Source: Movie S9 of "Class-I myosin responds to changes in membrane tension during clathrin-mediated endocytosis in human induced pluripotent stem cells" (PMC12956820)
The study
The authors film genome-edited human induced pluripotent stem cells (WTC10 line) by TIRF microscopy, with or without Myosin1E (Myo1E), in media of different osmolarity used to vary membrane tension.

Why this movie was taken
It is the isotonic (300 mOsm, no shock) condition for Myo1E knockout cells, for comparison with hypotonic medium and with control cells. Four panels, left to right: AP2-RFP (endocytic coat marker; magenta in merge), Dnm2-GFP (dynamin2, scission factor; green), ArpC3-JF635 (Arp2/3 complex subunit, marks branched actin; cyan), and the merge. Single panels are grey. One frame per second for 5 min, clock 00:00 to 05:00 (min:s), played at 10 frames per second. In this assay imaging began about 10 s after medium was added. Scale bar 5 µm.

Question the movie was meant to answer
In cells without Myo1E in isotonic medium, where and when does ArpC3 appear at the cell's lower membrane, and how does it relate to AP2 and Dnm2 spots?

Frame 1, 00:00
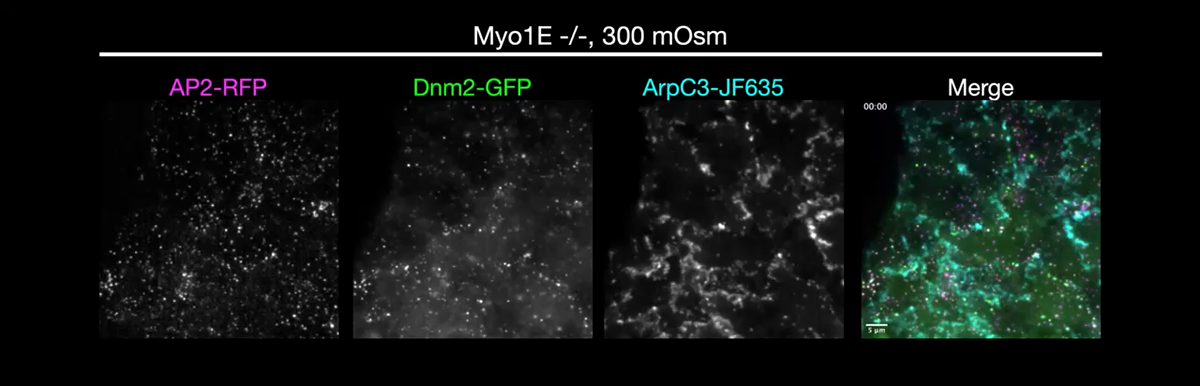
These stem cells take up membrane and cargo through clathrin-coated pits on their lower surface, the thin layer that TIRF illuminates. AP2 links clathrin to membrane lipids and cargo as a pit forms; dynamin2 gathers at the neck of a maturing pit and cuts it free. Arp2/3, reported by ArpC3, nucleates branched actin that in other work helps bend and pull in the membrane, especially when tension resists. Myo1E, a membrane-binding motor normally recruited late to pits, is missing here, and without osmotic shock the movie probes how Arp2/3 organises at ordinary tension.

At the start, endocytosis appears well populated: AP2 marks hundreds of diffraction-limited pits, while fewer carry bright Dnm2, as expected if dynamin peaks only late in a pit's life. The Dnm2 haze is probably cytosolic protein, stronger where the cell sits closer to the glass.

Most of the Arp2/3 signal, however, lies in irregular, branching bands and patches micrometres long, far larger than a pit. Many AP2 and Dnm2 spots sit in the ArpC3-poor areas between them, while some overlap the bands, which could be chance. The bands may be cortical actin waves, ruffles or cell-contact networks; one frame cannot tell whether they move or which pits recruit their own Arp2/3.

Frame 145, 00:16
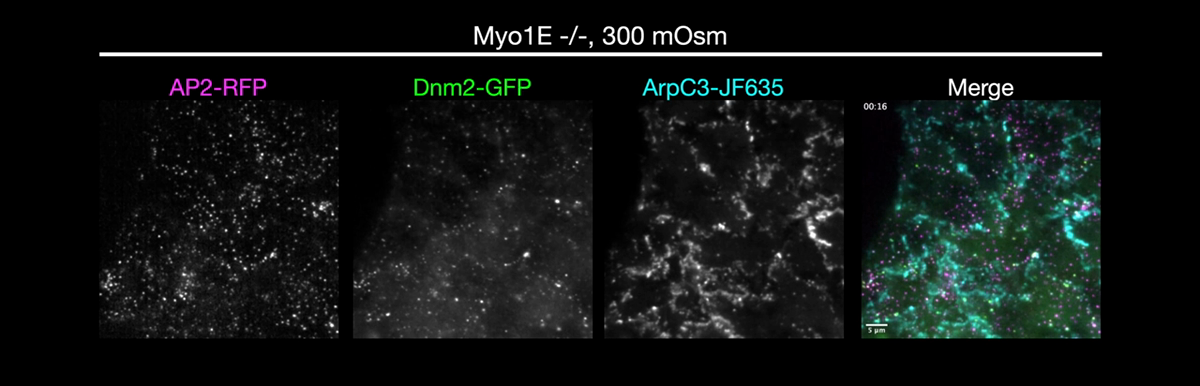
Over these 16 seconds the branched actin network stays mostly in place while its edges remodel. The large ArpC3 bands keep their positions as short branches change shape and the strongest band, toward the cell interior, becomes more hooked. Actin waves in other cells often travel about 0.1 µm per second, which would show here as a shift of more than a micrometre, so fast travelling waves now look less likely.

The pits turn over on their own schedules. Most AP2 spots persist, fitting coat lifetimes of tens of seconds or more, whereas individual Dnm2 spots dim or brighten within seconds. One Dnm2 patch brightens steadily and coincides with AP2 and a compact ArpC3 spot, so Arp2/3 can still gather at an endocytic site without Myo1E. The patch is large and elongated, probably several pits or a stalled site rather than one scission event. The general Dnm2 haze fades as well, perhaps through bleaching, so dimming spots cannot all be read as completed scission.

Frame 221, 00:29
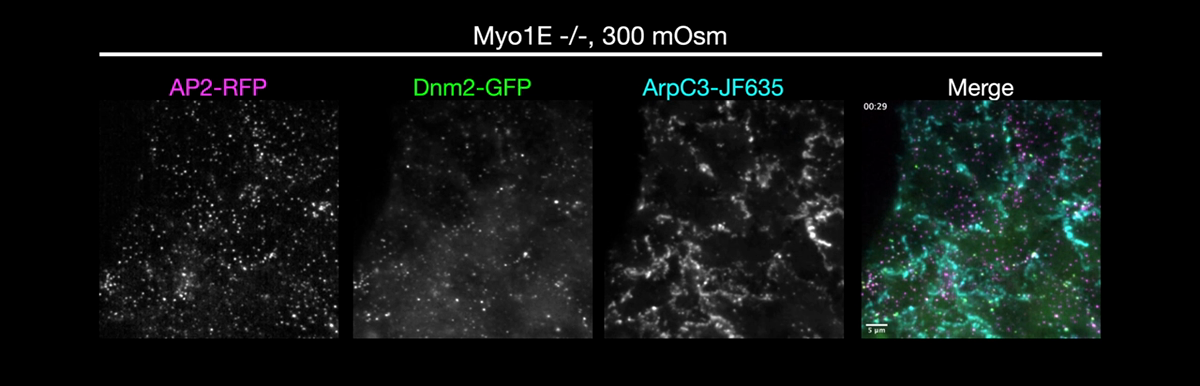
The branched actin network is being held in place rather than travelling. Across another 13 seconds the large ArpC3 bands keep their positions and outlines, with only slight reshaping along the hooked band and fine branches. Arp2/3-made filaments usually turn over within seconds to tens of seconds in other cells, so Arp2/3 is probably being renewed at fixed membrane sites such as ruffles, folds or cell contacts. This further weakens the travelling-wave idea.

Between the bands, ArpC3 also forms small, pit-sized spots. Some may be single endocytic sites recruiting their own Arp2/3, but most AP2 spots in these gaps show no obvious ArpC3 partner.

The bright site where AP2, Dnm2 and ArpC3 coincide is still there, with Dnm2 and ArpC3 both somewhat dimmer. Its persistence fits a long-lived cluster or stalled site better than one pit completing scission, and the partial dimming could be shrinking recruitment or bleaching.

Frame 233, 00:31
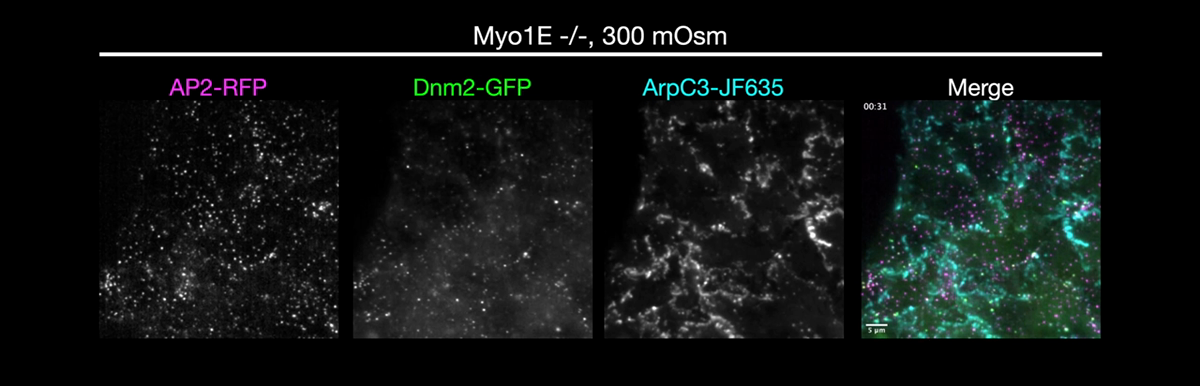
Neither the endocytic sites nor the branched actin network changes clearly over these two seconds. The hooked ArpC3 band and finer branches keep their shape, and nearly all AP2 and Dnm2 spots stay put. That is expected, since in other cells a coat takes tens of seconds to mature and even the dynamin burst before scission usually lasts several seconds.

The stillness does clarify how the proteins are arranged. At the persistent site where all three meet, ArpC3 seems to extend to one side of the AP2/Dnm2 signal rather than matching it exactly. This could be actin assembling asymmetrically around a pit or cluster, although a small offset between channels would look similar. A dense AP2 cluster also overlaps strong ArpC3 at the base of the hooked band, while many pits elsewhere have no evident ArpC3. Whether Arp2/3 is recruited to that cluster or the pits merely lie within the larger actin structure remains unresolved.

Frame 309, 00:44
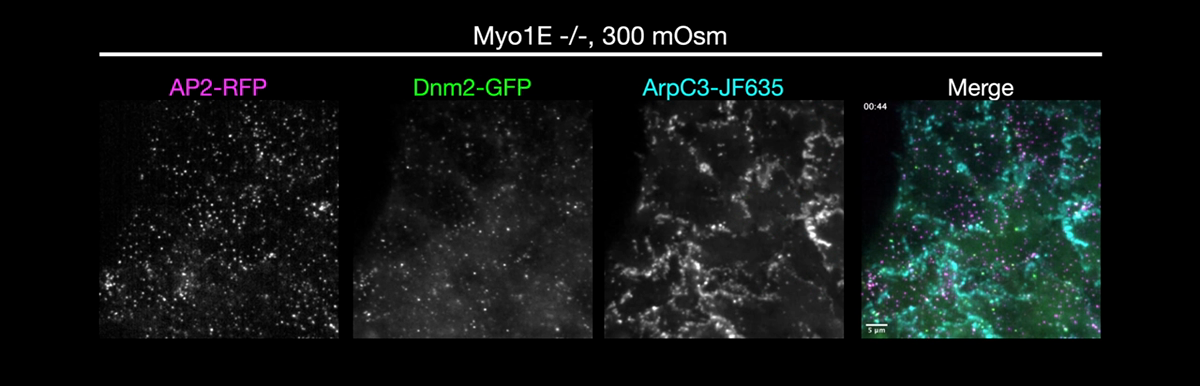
The long-lived site where all three proteins meet is winding down its dynamin and branched actin without losing its coat. Over these 13 seconds its elongated Dnm2 signal falls progressively and its ArpC3 shrinks to a compact spot alongside, while AP2 stays visible in the same place. The decline is steeper than in neighbouring spots, so bleaching alone is unlikely. Some vesicles may have left a multi-pit cluster, or dynamin and Arp2/3 may have disassembled without scission; the retained AP2 does not fit a single pit departing completely.

Other sites are recruiting dynamin meanwhile. Two Dnm2 spots strengthen near this cluster, and both have Arp2/3: one has a short ArpC3 streak running from its side, the other a faint, compact ArpC3 spot in the same place as its dynamin. Neither shows clear AP2 at the dynamin itself. Without Myo1E in isotonic medium, then, Arp2/3 can still gather at sites that are loading dynamin, although its amount differs between them.

The large ArpC3 bands hold their positions, and the hooked one keeps its beaded form, still favouring actin maintained at fixed membrane structures.

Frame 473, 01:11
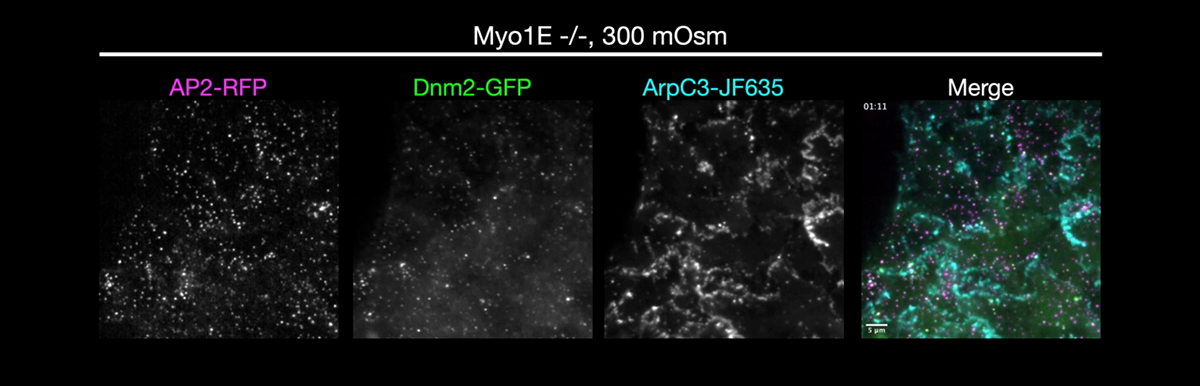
Two small dynamin sites between the bands follow different courses, and both carry Arp2/3. At one, a compact Dnm2 spot with a faint ArpC3 spot in the same place holds until about 00:50, then both fade; ArpC3 is gone by about 00:58 and Dnm2 nearly so by 01:02. Joint loss within about 10 seconds fits scission followed by actin disassembly, although no AP2 is evident there, so it may not be a clathrin pit. At the other, the Dnm2 spot beside the ArpC3 streak stays bright to about 00:55 and drops to a weak remnant by about 01:05, yet the streak is still there at 01:11, so its actin outlasts most of its dynamin.

The former three-protein site is loading dynamin again. It has kept AP2 and a compact ArpC3 spot at its edge, and from about 01:05 a new Dnm2 burst builds exactly on that ArpC3 spot, close to its peak at 01:11. A retained coat with Arp2/3 already beside it fits a multi-pit cluster finishing one pit after another.

The large ArpC3 network remodels slowly. The hooked band stays in place while ArpC3 at its base forms a clearer arch around the dense AP2 cluster, and some broader patches elsewhere thin into finer strands. This suggests local assembly and loss, with some bleaching possible.

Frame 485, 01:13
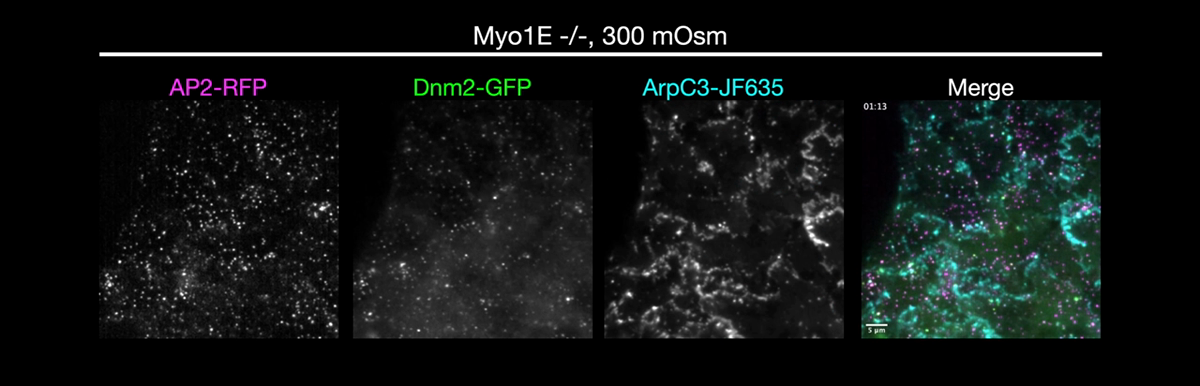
The new dynamin burst at the former three-protein site is already past its peak: over these two seconds its Dnm2 falls by about a quarter, while the compact ArpC3 spot under it does not change. Dynamin leaving within seconds as Arp2/3 stays behind is what a pit passing scission would show, though dynamin could also fall off an intact neck. Most other AP2 and Dnm2 spots keep their places, and the ArpC3 bands, including the arch around the dense AP2 cluster, hold their outlines. A brief rise and fall in the diffuse ArpC3 background affects the whole field at once, so it is not Arp2/3 recruitment.

The steadiness shows how the network is built. Much of it consists of rows of pit-sized ArpC3 puncta, and the hooked band is a series of short bars, all keeping their positions from second to second. Arp2/3 is therefore probably concentrated at many discrete, stable sites along membrane folds or cell contacts rather than in one continuous sheet. This also means that a compact ArpC3 spot on a band cannot by itself be assigned to a pit. The clearest evidence for endocytic Arp2/3 without Myo1E remains the isolated spots that rise or fall with Dnm2 between the bands.

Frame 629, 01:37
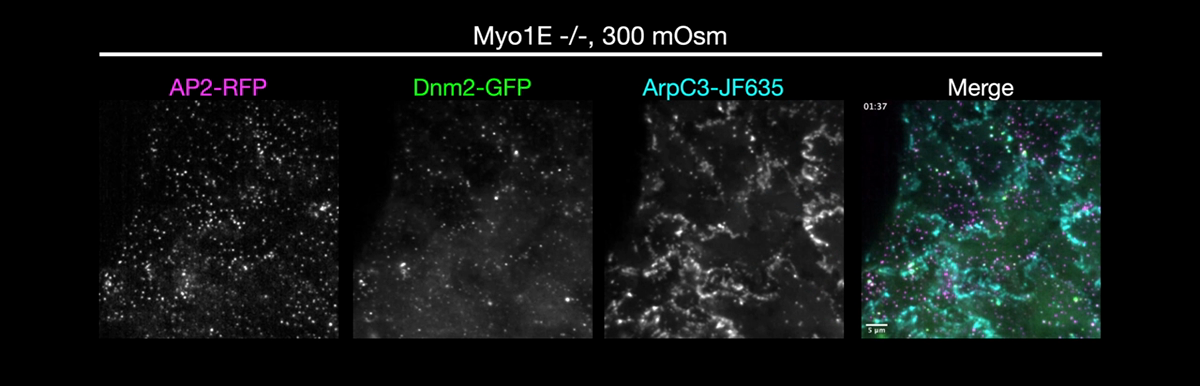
Endocytic sites keep recruiting dynamin without Myo1E, and at several of them Arp2/3 builds with it. A Dnm2 spot at the margin of the mottled ArpC3 patch strengthens to a plateau near 01:32, and ArpC3 at its position rises modestly with it until about 01:25, above an AP2 spot that stays. A second Dnm2 spot, in otherwise ArpC3-poor membrane toward the cell interior, climbs slowly throughout and sits on a compact ArpC3 spot, with AP2 about half a micrometre to one side. A third begins to load at about 01:25 in a nearby gap, and its ArpC3 rises by roughly half over the same seconds. None has reached a clear scission-like loss, so they may be slow sites or small clusters; a tight match of the two proteins in a gap is hard to explain by chance overlap with a band.

The hooked ArpC3 band keeps its rows of bars, but finer parts remodel: a small isolated patch gradually fades, and one thin branch bows outward as a compact ArpC3 spot builds at its tip from about 01:25. That spot has no obvious Dnm2 partner yet. It could be renewed Arp2/3 nucleation at a membrane fold or contact, or an endocytic site that has not reached its dynamin stage.

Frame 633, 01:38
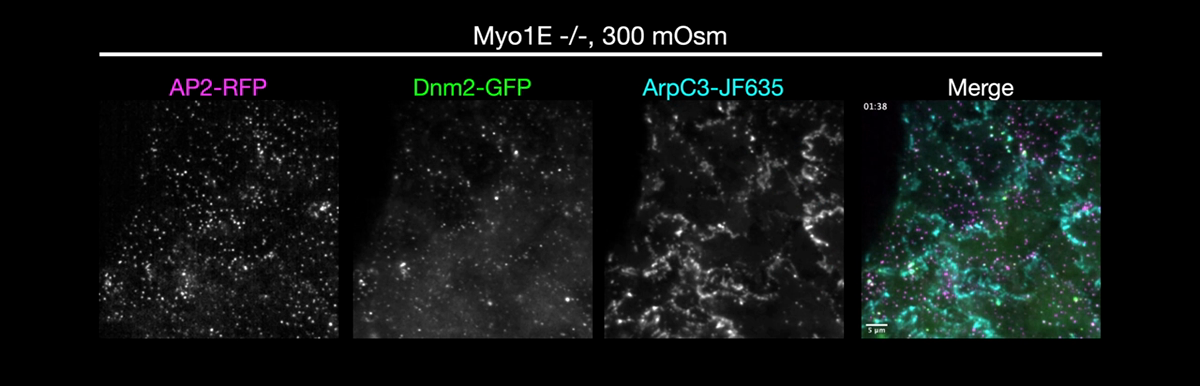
Over this single second the endocytic sites and the branched actin network hold steady. The two Dnm2 spots that strengthened earlier are still bright, so neither has yet shown the loss expected after scission. AP2 spots keep their places, as expected for coats that in other cells take tens of seconds to mature.

Arp2/3 also stays where it was: the hooked band keeps its separate bars, and the compact ArpC3 spot remains at the tip of the bowed branch, still without an obvious Dnm2 partner. Its persistence means the earlier build-up was not momentary flicker, and probably reflects continued Arp2/3 nucleation or retention at that membrane site. One second is too short to tell those apart, because subunits could be exchanging within a structure whose outline does not change.

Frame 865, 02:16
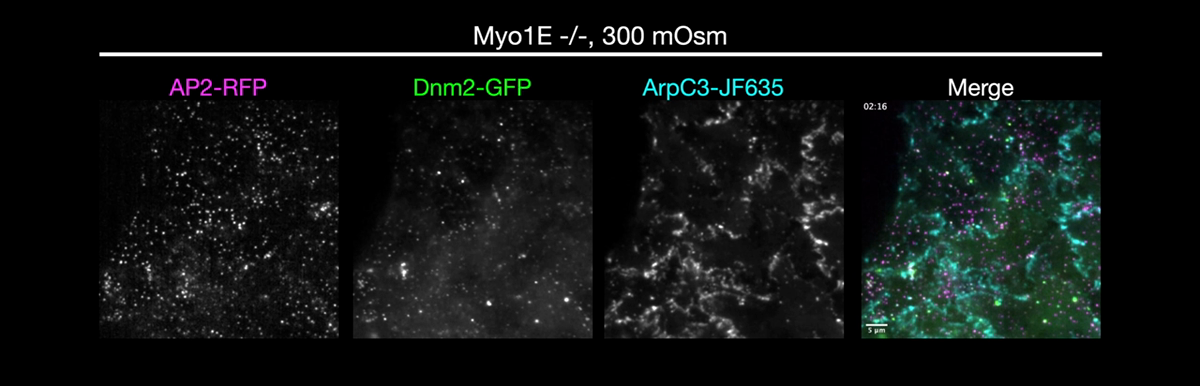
Dynamin follows several courses here, most of them linked to local Arp2/3. At the margin of the mottled ArpC3 patch, one bright Dnm2 spot and the ArpC3 under it fade together between about 01:38 and 01:56, while AP2 stays, as when one pit leaves a multi-pit cluster. A second Dnm2 spot, just beyond the patch, loses its AP2 by about 01:50 and from 01:55 shifts and stretches as a new ArpC3 bar assembles across its place; it could be a tubule drawn out by branched actin, but that is a guess.

At the tip of the bowed branch, dynamin now arrives where Arp2/3 was first: Dnm2 appears from about 01:40 and is strong by 01:55, while the compact ArpC3 spot weakens. That order makes an endocytic site more likely there than a simple fold.

Two Dnm2 spots in the gaps stay bright to 02:16, each on its own compact ArpC3 spot; one gains dynamin while its ArpC3 peaks near 01:50 and opens toward a ring. Neither has AP2 centred on its dynamin, though one has an AP2 spot about half a micrometre away, so they are probably slow or clustered assemblies. Near the cell edge, a cluster containing AP2 and ArpC3 gains elongated Dnm2 signal.

The hooked ArpC3 band stays anchored, but its smooth curve breaks into more irregular bars.

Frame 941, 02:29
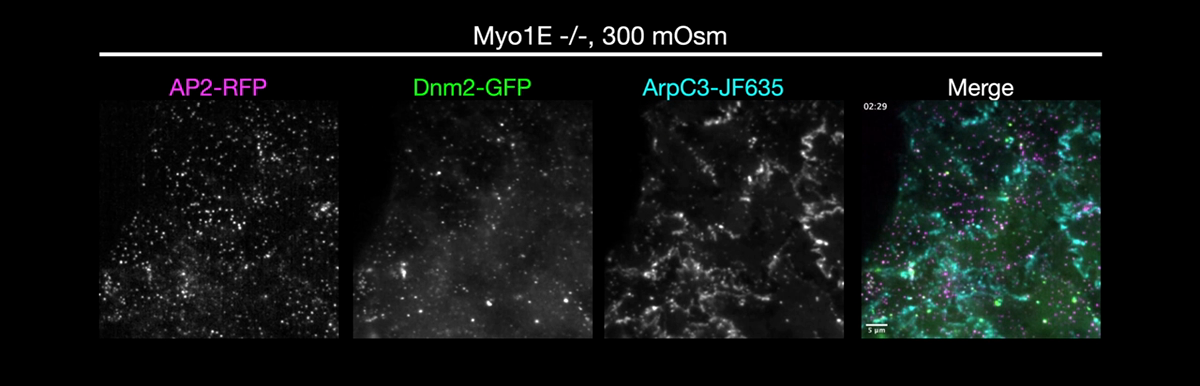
The site that began the movie with all three proteins now completes another round of dynamin and Arp2/3. Its Dnm2, which has been rebuilding, holds to about 02:25 and has largely gone by 02:29, its AP2 has roughly halved since about 02:10, and the compact ArpC3 spot beside it is at its brightest just as dynamin leaves. Coat loss, abrupt dynamin loss and peak Arp2/3 together fit scission of one or more pits, and show that the three can still be coordinated without Myo1E.

Arp2/3 is also being strengthened at selected points in the network rather than across it. In the mottled patch, two compact ArpC3 spots brighten progressively over these 13 seconds, and the short bar below them strengthens, while neighbouring bands hold or dim. Bleaching or a field-wide fluctuation cannot explain such local gains, so new branched actin is probably nucleating there. A Dnm2 spot lies close to the lower bar, but neither rising spot has a clear matching Dnm2 burst, so endocytic recruitment is possible but unproven.

The elongated Dnm2 cluster near the cell edge and the two bright Dnm2 spots in the gaps all persist. One of the latter now sits on a small ArpC3 ring and the other on a compact ArpC3 spot near its brightest, so both are long-lived assemblies of dynamin with branched actin.

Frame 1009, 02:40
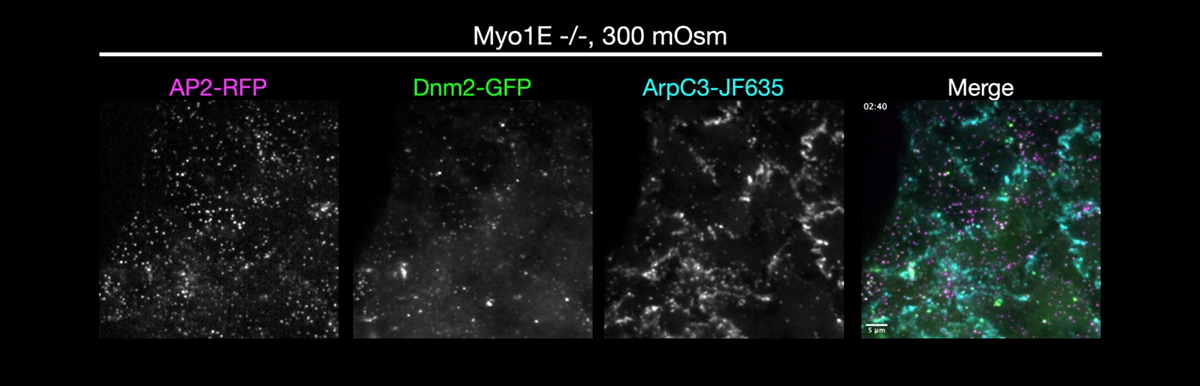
Small dynamin assemblies are ending and forming beside each other, and their Arp2/3 tends to leave a few seconds later. Toward the cell interior, one compact Dnm2 spot that was already dimming falls to a trace by about 02:36, and another fades over roughly 8 seconds. Each has a compact ArpC3 spot in the same place, weak at the first and clear at the second, that lingers and then declines behind the dynamin. Dynamin going first and branched actin following fits disassembly after scission, though abortive release is possible and their AP2 is too weak to follow. At the site that fired just before, ArpC3 likewise drains away after its dynamin has gone.

At the mottled patch, the Dnm2 spot near the lower ArpC3 bar dims progressively, yet the bar stays bright. The bar's Arp2/3 is therefore no longer coupled to that dynamin, and probably belongs mainly to the larger membrane-associated network.

One of the two long-lived Dnm2 spots in the gaps is now smaller and dimmer, and its compact ArpC3 spot has already lost about half its signal. The other remains strong above its small ArpC3 ring, so bleaching does not explain the difference, and the first is probably shedding both proteins.

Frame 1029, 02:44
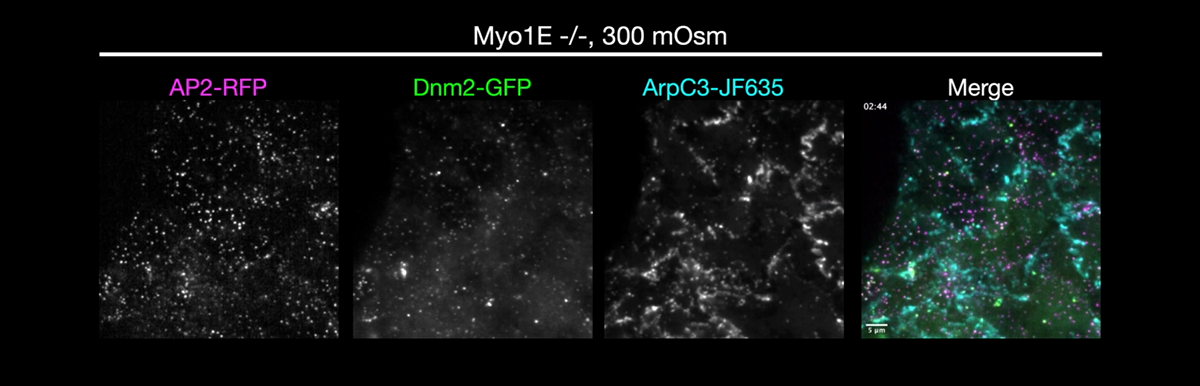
Several dynamin sites are unloading over these four seconds, while the branched actin network holds still. The smaller of the two long-lived Dnm2 assemblies drops steeply, and a compact Dnm2 spot toward the cell edge loses nearly half its signal, with a small fall in its ArpC3. Another compact Dnm2 spot, next to a band, dims only slightly while ArpC3 there barely changes, as expected if that actin belongs to the band. Most AP2 spots keep their places, and the mottled patch keeps its two compact ArpC3 spots and lower bar. A brief rise in diffuse ArpC3 around 02:41 spans the whole field and reverses, so it is not Arp2/3 recruitment.

The sites also differ in make-up. The stronger long-lived Dnm2 assembly looks like two or more touching spots with little AP2 at its centre, bordered by a small ArpC3 ring, so it is probably a cluster of dynamin-rich structures with its own branched actin rather than one pit neck. The dense AP2 cluster at the base of the hooked band is nearly the reverse: it keeps abundant coat, partly enclosed by ArpC3, but at this time little Dnm2. Without Myo1E, then, coat-rich and dynamin-rich assemblies can each persist, both with Arp2/3 close by.

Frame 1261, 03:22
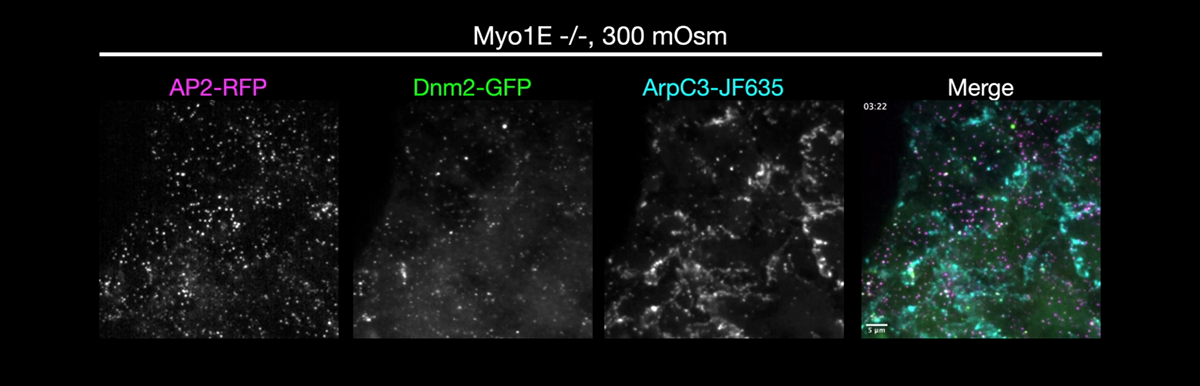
Long-lived dynamin assemblies are now dispersing along with their branched actin. The clustered Dnm2 spots in the gap, previously bright for about a minute, shrink from 02:44, are faint by about 02:56 and have essentially gone by 03:10, and the small ArpC3 ring beneath them opens and fades over the same half minute. Their weaker neighbour loses its Dnm2 by about 02:55 and its compact ArpC3 spot by about 03:05. Calling these assemblies stalled was too strong: they were slow or clustered but could still be cleared, by scission or by dynamin falling off.

New sites load both proteins meanwhile, so bleaching cannot explain the loss. Beyond the mottled patch, in an ArpC3-poor area, a Dnm2 spot rises steadily from about 02:45 to 03:15 and a compact ArpC3 spot rises with it in the same place, with only weak AP2. Nearer the top of the cell, another Dnm2 spot keeps brightening above a weaker compact ArpC3 spot.

Arp2/3 is also switching within the network. In the mottled patch, the ArpC3 spot at the edge dims by about 40 percent and then recovers, while the upper part becomes a bright, ring-like arch. A new isolated ArpC3 spot appears beside the patch at about 03:03 and persists to 03:22, with faint AP2 but no clear Dnm2 burst. The hooked band stays anchored while its bars reshape.

